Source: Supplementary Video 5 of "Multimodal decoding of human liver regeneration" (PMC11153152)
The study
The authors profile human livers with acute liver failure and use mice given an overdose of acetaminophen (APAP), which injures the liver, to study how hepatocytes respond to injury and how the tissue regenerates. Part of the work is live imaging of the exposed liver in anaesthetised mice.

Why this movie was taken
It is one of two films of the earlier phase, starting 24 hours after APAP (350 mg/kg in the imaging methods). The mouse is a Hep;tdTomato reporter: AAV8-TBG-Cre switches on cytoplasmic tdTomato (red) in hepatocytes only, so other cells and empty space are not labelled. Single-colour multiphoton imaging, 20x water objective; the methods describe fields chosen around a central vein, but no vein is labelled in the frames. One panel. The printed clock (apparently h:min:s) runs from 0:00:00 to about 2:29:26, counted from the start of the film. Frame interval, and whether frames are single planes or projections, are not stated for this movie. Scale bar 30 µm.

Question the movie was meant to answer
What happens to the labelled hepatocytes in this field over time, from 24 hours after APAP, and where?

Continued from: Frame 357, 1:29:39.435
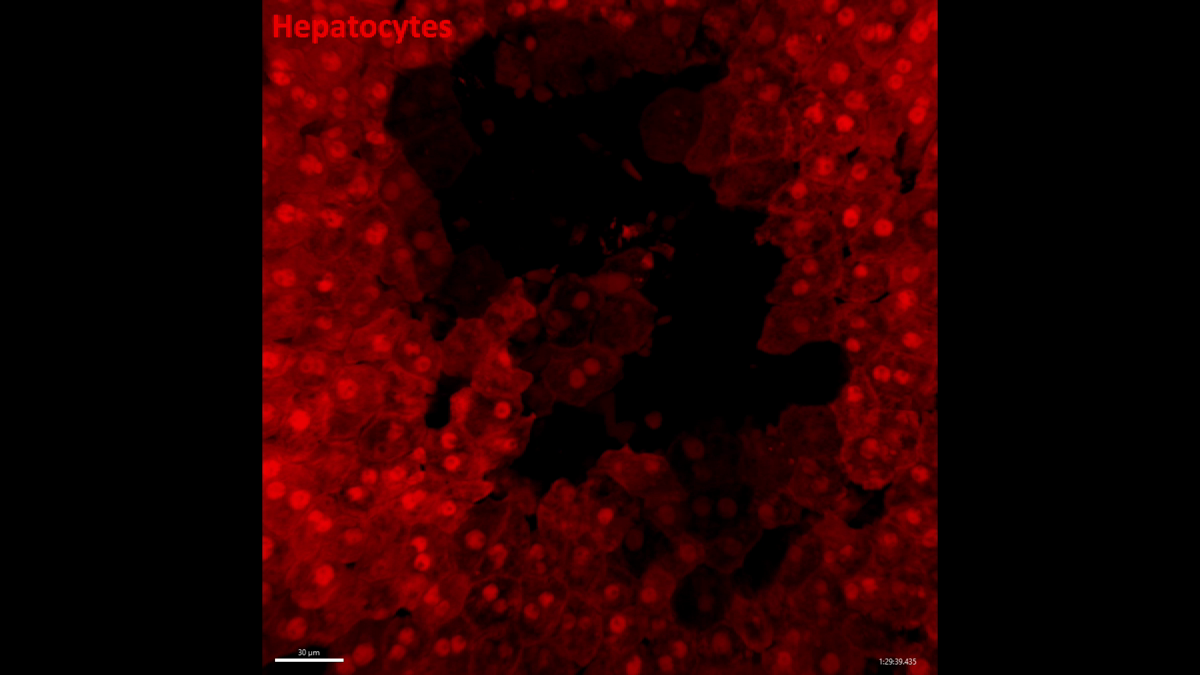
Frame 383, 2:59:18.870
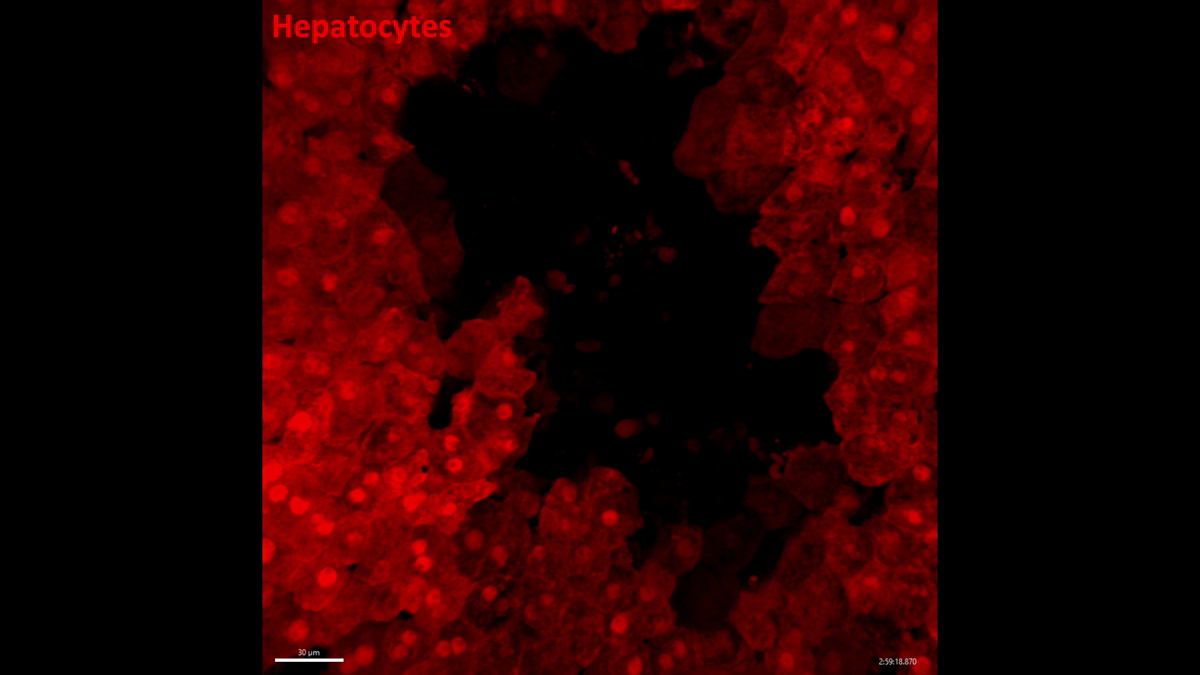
No new biological time passes, but this pass shows hepatocytes failing at very different speeds, often on their own schedule. The brighter cell on the lower margin dims evenly by 1:40 and is a faint residue by 1:50, whereas the binucleate island cell is already pale at 1:30 yet keeps both nuclei to 2:29. Even within the island, loss is staggered. The cell above the binucleate one, with darker cytoplasm, has two nuclei of its own; one is lost by 2:00, the other is faint by 2:20, and the whole cell is gone by 2:29, when its binucleate neighbour still holds both nuclei. By 2:40 that neighbour is a ghost with residual cytoplasm but no clear nuclei.

The upper margin also fails piecemeal: a pale band still present at 2:00 loses a cell by 2:10, more by 2:40, and leaves one ghost with a faint nucleus-like spot at 2:59.

Abrupt loss after apparently good tdTomato retention suggests sudden membrane rupture, so brightness predicts survival only loosely. Zonal CYP2E1 would set which region is vulnerable; differences in glutathione or mitochondrial reserve probably set each cell's timing.

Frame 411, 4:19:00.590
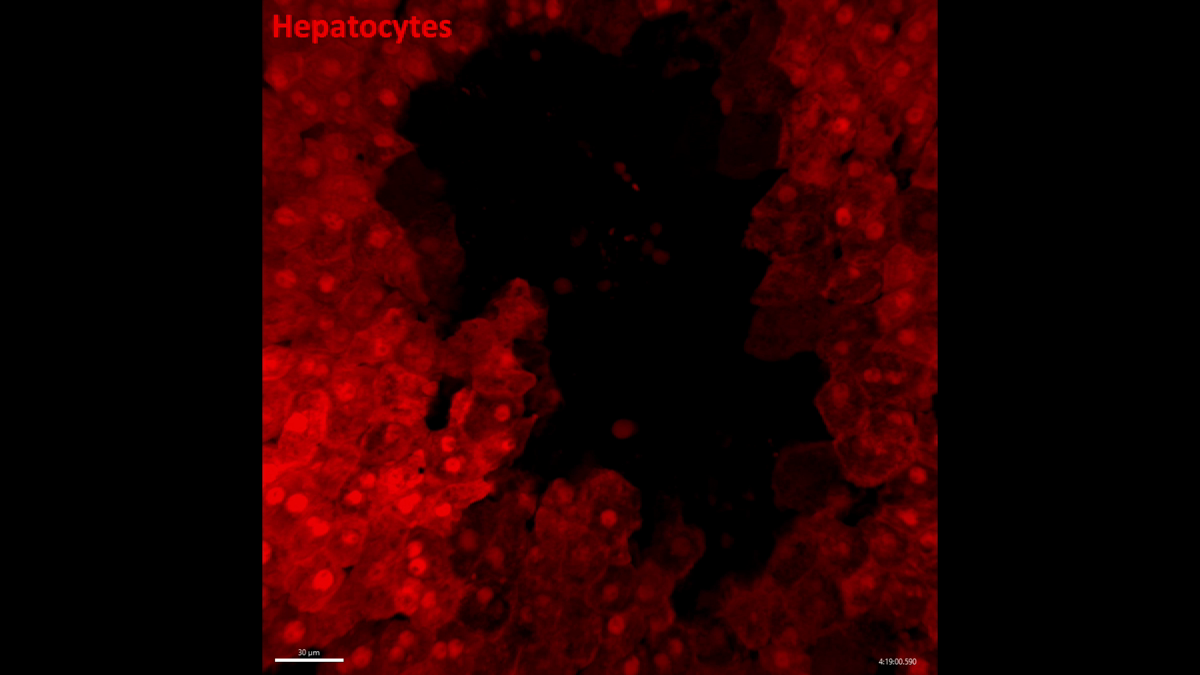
No new biological time passes, but in this pass neighbouring hepatocytes fail almost together. In the upper right cluster, the inner cell stays brighter than the outer one, by about half again at 3:39, and both dim gradually after 2:29 relative to the surviving cells behind. Both, with the cell below, keep their outlines to 4:09. By 4:19 the outer and lower cells have gone, leaving the inner one as a ghost. Not every cell therefore keeps its own schedule. A slow leak followed by rupture would explain both phases. The shared timing may reflect similar injury, or ions and small signals passing through gap junctions; tdTomato itself is too large to cross. Hepatocytes directly behind keep their nuclei and borders.

On the upper margin, the ghost's cytoplasm disappears by about 3:29, yet its nucleus-like spot remains nearly in place at 4:19. It is probably a nuclear remnant that retained tdTomato after the cytoplasm emptied, although a stationary phagocyte could look similar.

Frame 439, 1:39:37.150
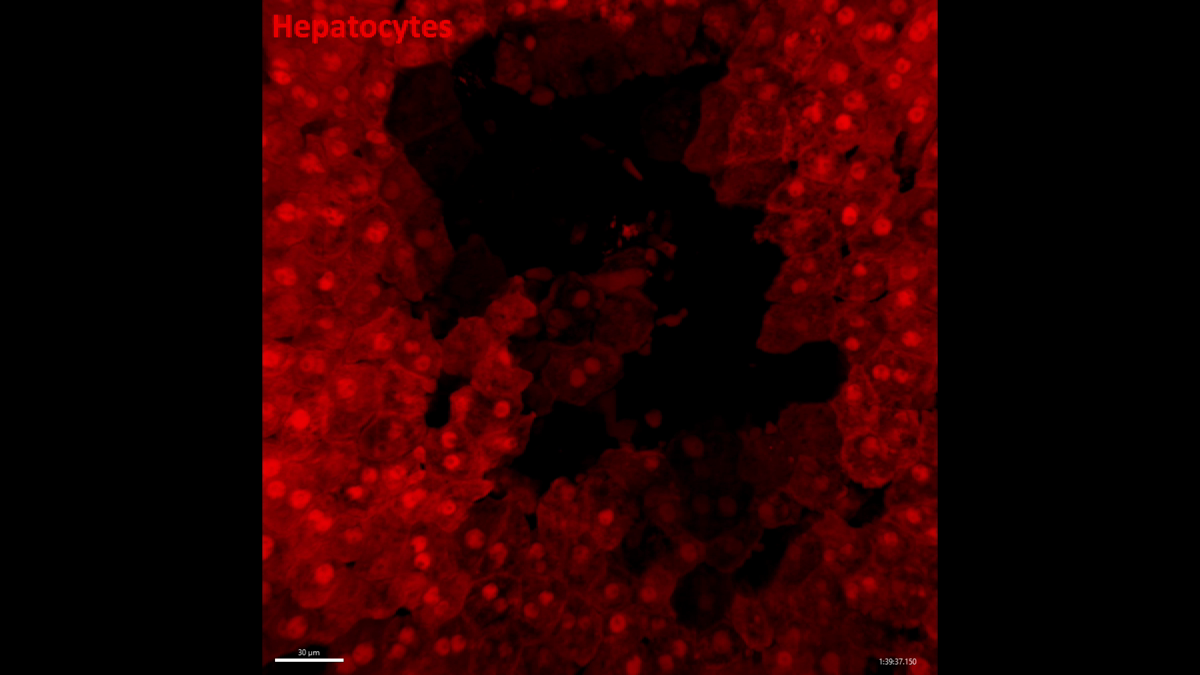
No new biological time passes up to 1:39, but this pass narrows how one right-flank hepatocyte ruptures. The cell beside the upper wound edge has an angular outline at 0:30, with its neighbours already emptying. By 0:40 it is a rounded ghost bulging into the open space; it holds that shape at 1:00 and is gone by 1:10. Swelling with loss of neighbour support would explain the rounding, and failure of the last membrane barrier the final loss. Nearby, a nucleus is still visible at 0:30 where cytoplasm has largely gone. At 0:40 two small bodies lie there in empty space, and by 1:00 both have vanished, so nuclear remnants may clear within about 20 minutes.

One caution: cells of the upper right cluster and upper margin show more cytoplasmic tdTomato at 1:39 than at 0:20, while their nuclei fade. Leakage cannot add cytoplasmic signal, so a depth shift or nuclear release into cytoplasm is likely, weakening my use of early nuclear blurring there as a sign of failure.

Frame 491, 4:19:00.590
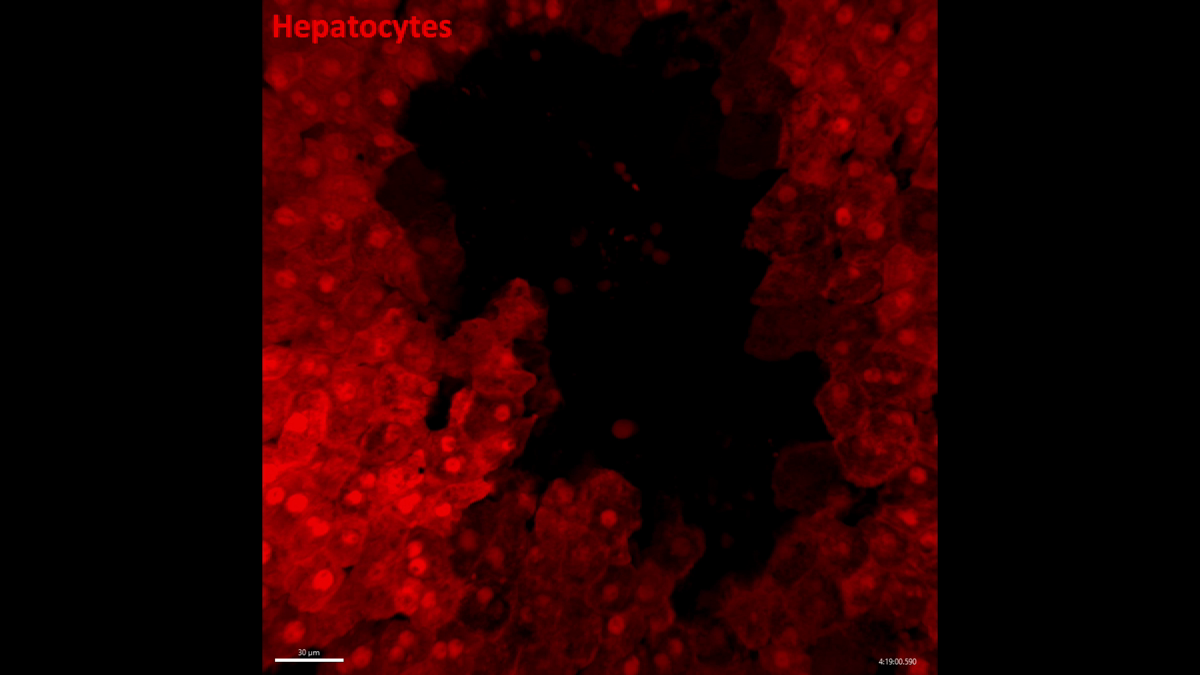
No new biological time passes, but this pass shows hepatocytes still failing on the flank opposite the upper right cluster. In the dim pair left there, the upper cell keeps moderate tdTomato at 1:39, has under half of it by 3:00 and about a quarter at 4:19, when it is a faint, outlined ghost. Its lower neighbour loses only about a quarter. Part of the drop falls at 2:29 to 2:39, when brightness shifts across the whole field. A slow leak through a failing membrane is still likely, as in the upper right cluster, where the hepatocytes just behind keep their nuclei and sharp borders. Those survivors also dim somewhat, so modest fading alone is weak evidence of injury.

Inside the wound, one body can be followed. It is elongated, about 10 µm long, at 1:39, becomes beaded by 3:00, stretches into a chain of nearly 20 µm at 3:09 and draws together again, and at 4:19 is a short string of small bodies almost in place. Because the chain extends and shortens, a deformable phagocyte or shifting debris fits better than one-way fragmentation.

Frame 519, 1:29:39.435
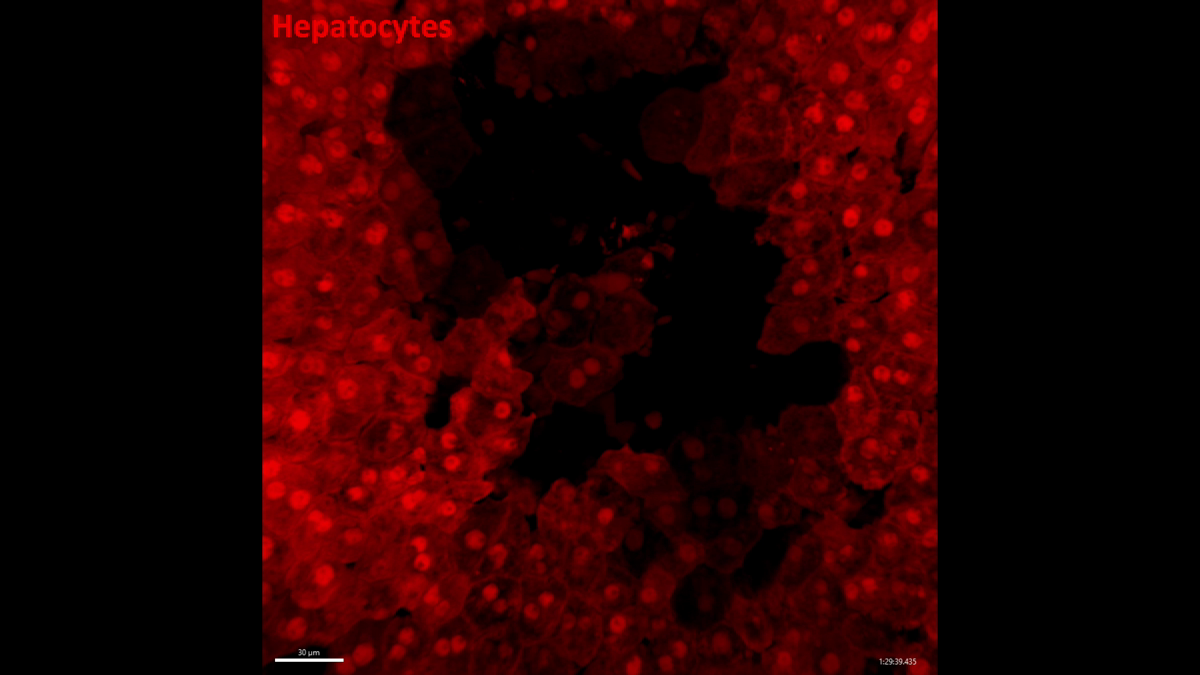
No new biological time passes, but the flank beside the original gap shows which hepatocytes withstand the injury. From 0:30 to 1:30 they keep the same nuclei, borders and positions, including those lining the open space, and most are still recognisable at 4:19. Exposure at an edge is therefore not enough to kill a hepatocyte; these cells probably generated less NAPQI or kept enough glutathione and mitochondrial function. A narrow cleft among them also keeps its shape, as a small vessel would, although no vessel is labelled. One hepatocyte there has darker cytoplasm from about 0:40, yet its outline persists to 4:19, so dark cytoplasm alone does not predict death.

On the opposite side of the wound from the upper right cluster, hepatocytes with dark cytoplasm and visible nuclei at 0:50 are evenly pale by 1:30, nuclei lost. tdTomato released from failing nuclei could explain this. Steady nuclei in the surviving flank make a general depth shift less likely, though local tilt remains possible.

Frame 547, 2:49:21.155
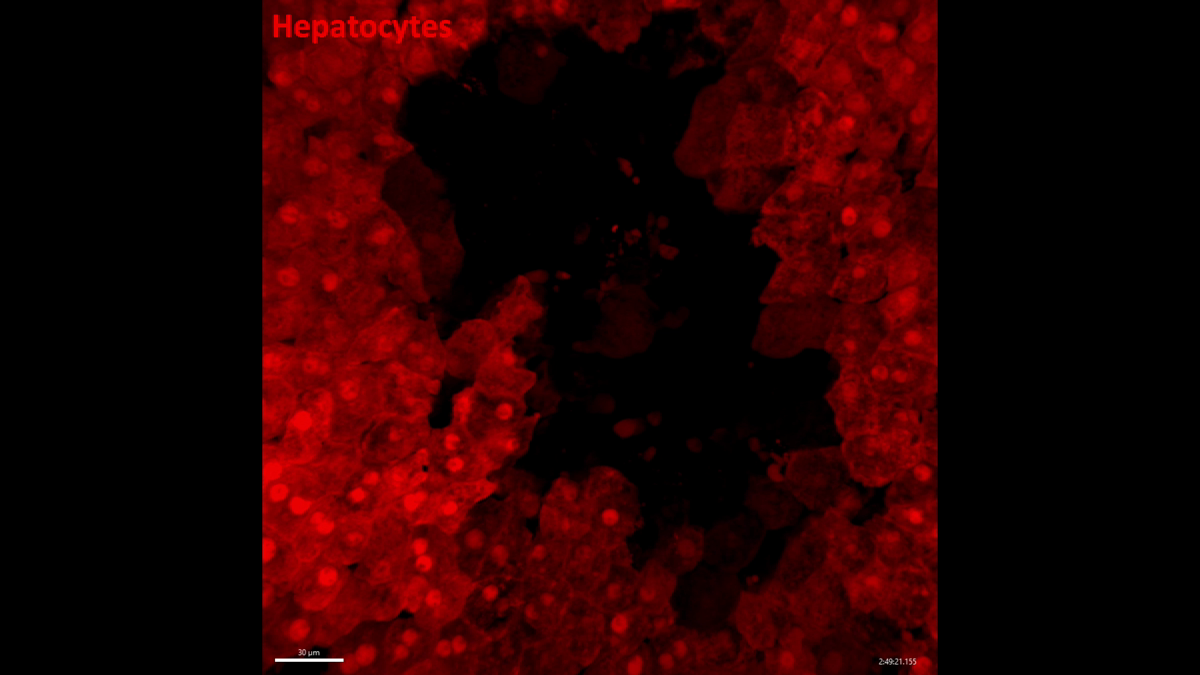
No new biological time passes, but this pass shows how the island's binucleate hepatocyte fails at the end. Its nuclear tdTomato is steady to 2:00, falls by about a quarter by 2:29 with both nuclei still distinct, and by 2:39 the nuclei have merged into a faint, even ghost; by 2:49 it has gone. A small field-wide shift in depth or brightness between 2:29 and 2:39 may exaggerate how suddenly the nuclei blur, but fading began before it. Both nuclei share one cytoplasm, so a single membrane failure, with the nuclear envelopes giving way at about the same time, would explain their joint loss. The hepatocyte above it is still a pale ghost at 2:49, while the bright flank cells left exposed keep their nuclei and pointed edges and do not spread toward the space.

Just below the island, a small body becomes conspicuous between 2:10 and 2:29, and by 2:49 is an elongated profile about 13 µm long. A remnant that only leaks should not brighten, so it may be a phagocyte that took up tdTomato, or debris moving into view. This weakens any reading of the wound's bodies as uniformly inert residue.

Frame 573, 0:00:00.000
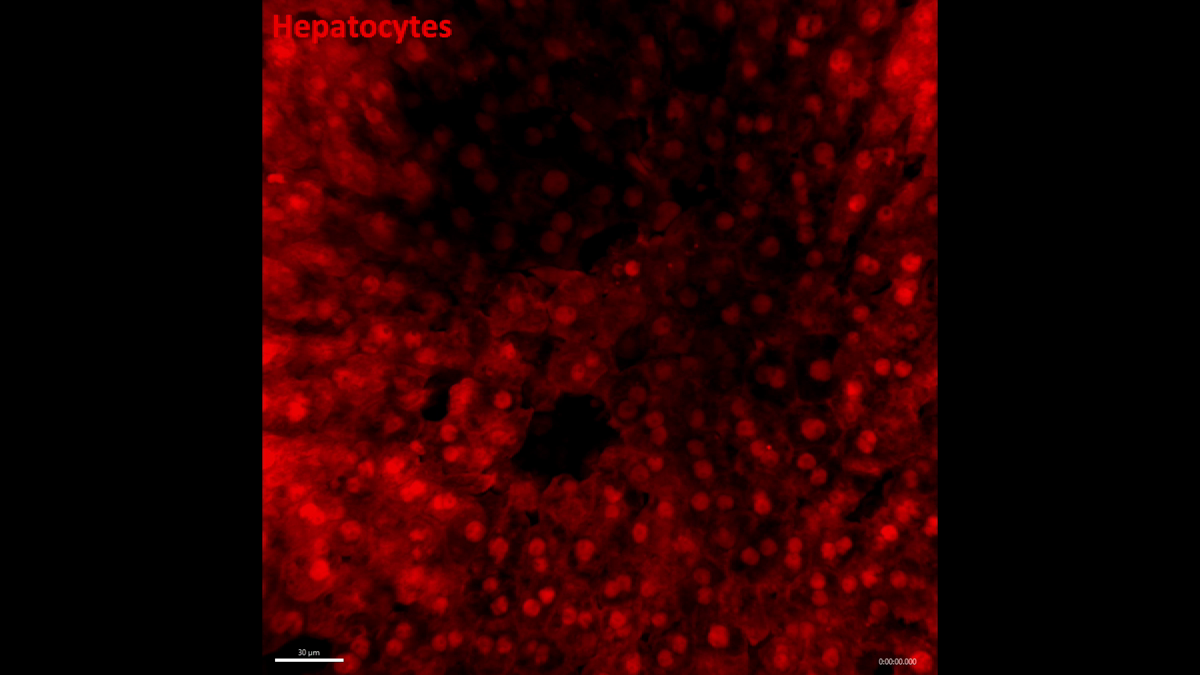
No new biological time passes; the film runs on to at least 4:09 and restarts, so the intact tissue at 0:00 is not repair.

This pass shows a lower-margin hepatocyte changing shape as its neighbours die. It is angular at 2:49. The two palest cells nearby have gone by 3:49, and the ghost touching it is present at 3:59 and gone at 4:09, when the dim cell has become smoothly rounded. Lost attachments, a weakened cortex and osmotic swelling probably all contribute, though a change in outline cannot prove a gain in volume.

Below the island, the compact oval body stays put from 2:49 to 4:09, 11 to 13 µm long and no dimmer, while smaller bodies nearby mostly fade. An intact membrane or slow degradation probably keeps tdTomato inside it. A settled phagocyte or a sealed hepatocyte fragment would both fit.

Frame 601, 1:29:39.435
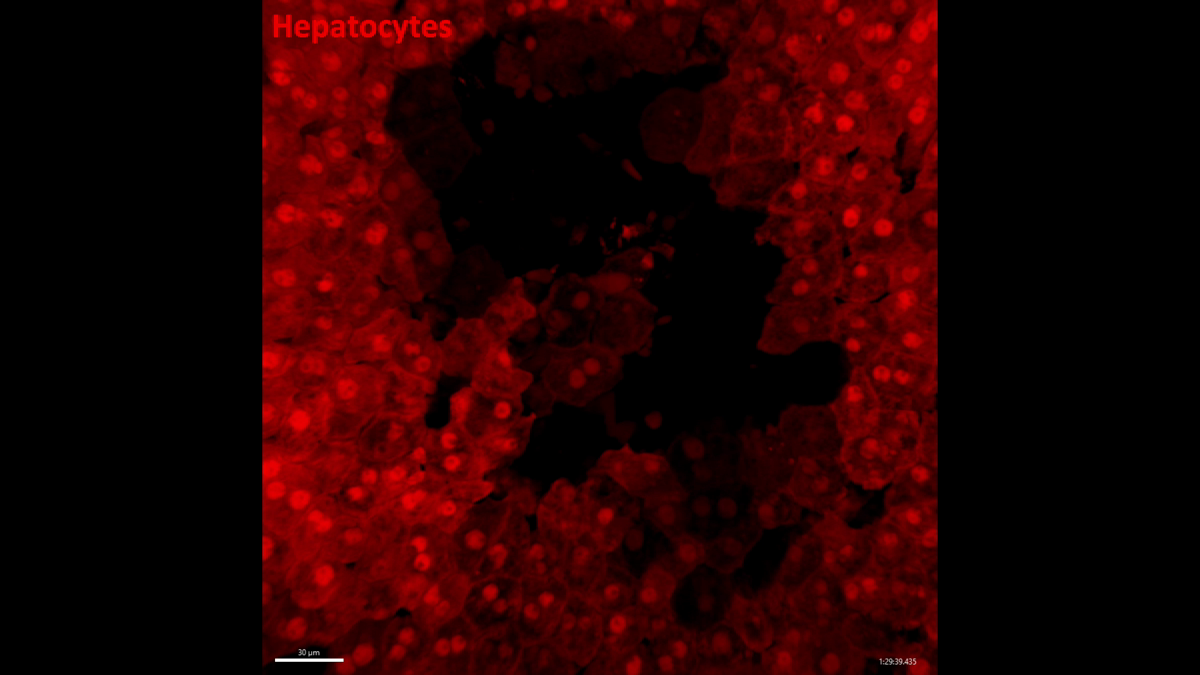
No new biological time passes, but this pass shows death opening the tissue at two separate foci rather than spreading from the original gap. By 0:30 most nuclei have faded in the upper middle and in a second patch toward the right flank, while hepatocytes between them still hold nuclei. That bridge is a faint residue at 1:00, and the two spaces join by 1:10. Many similarly poisoned cells probably reach membrane failure independently, although a local signal could still spread within each patch.

In the upper right cluster, two neighbouring nuclei, probably of one binucleate hepatocyte, stay distinct to 0:50 and are faint at 1:00 in the same outlined cell, whose cytoplasm meanwhile becomes brighter and more even. The nuclei are hard to see from 1:10. tdTomato redistributing from the nuclei would fit, but flank cells behind brighten as strongly over the same hour, so a shift in depth or illumination probably contributes.

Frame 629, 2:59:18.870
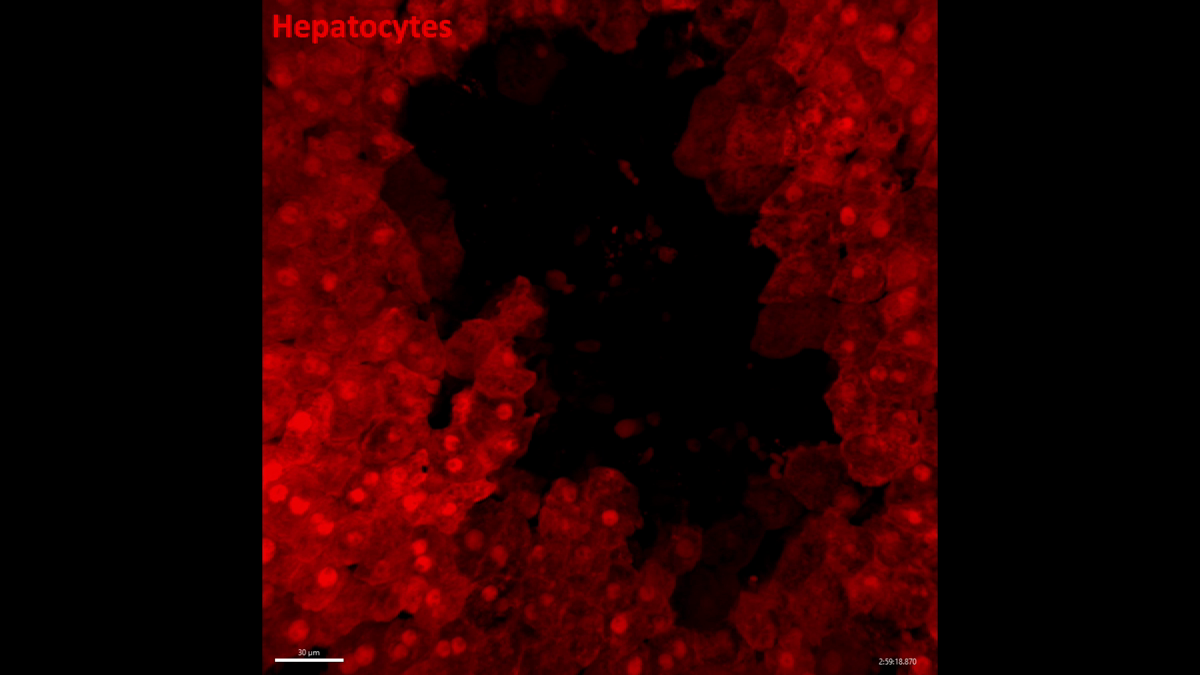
No new biological time passes, but this pass shows the body below the island withdrawing, returning and changing shape, so it is not simply fading residue. At 1:30 a faint strand runs from the island to the brighter hepatocyte on the lower margin. That hepatocyte collapses between 1:40 and 1:50, and by 2:00 the strand has shrunk to a stub at the island's edge, as if its lower anchor had gone. A bright spot appears on the stub at 2:10, grows into a rod about 16 µm long by 2:19, about twice as bright as the strand at its peak, and bends at 2:29. By 2:49 it is a separate, compact oval. A round body beside it barely shifts, so tissue drift cannot explain this. Recoil of a hepatocyte process fits the first step; a phagocyte carrying tdTomato and crawling into the space fits the brightening and re-extension better.

At the lower margin, the neighbour exposed by that collapse has a smooth, domed free edge by 2:19, yet keeps its nucleus and tdTomato to 2:59. Rounding therefore can reflect lost neighbour support alone, which weakens my use of bulging as a sign of lethal swelling.

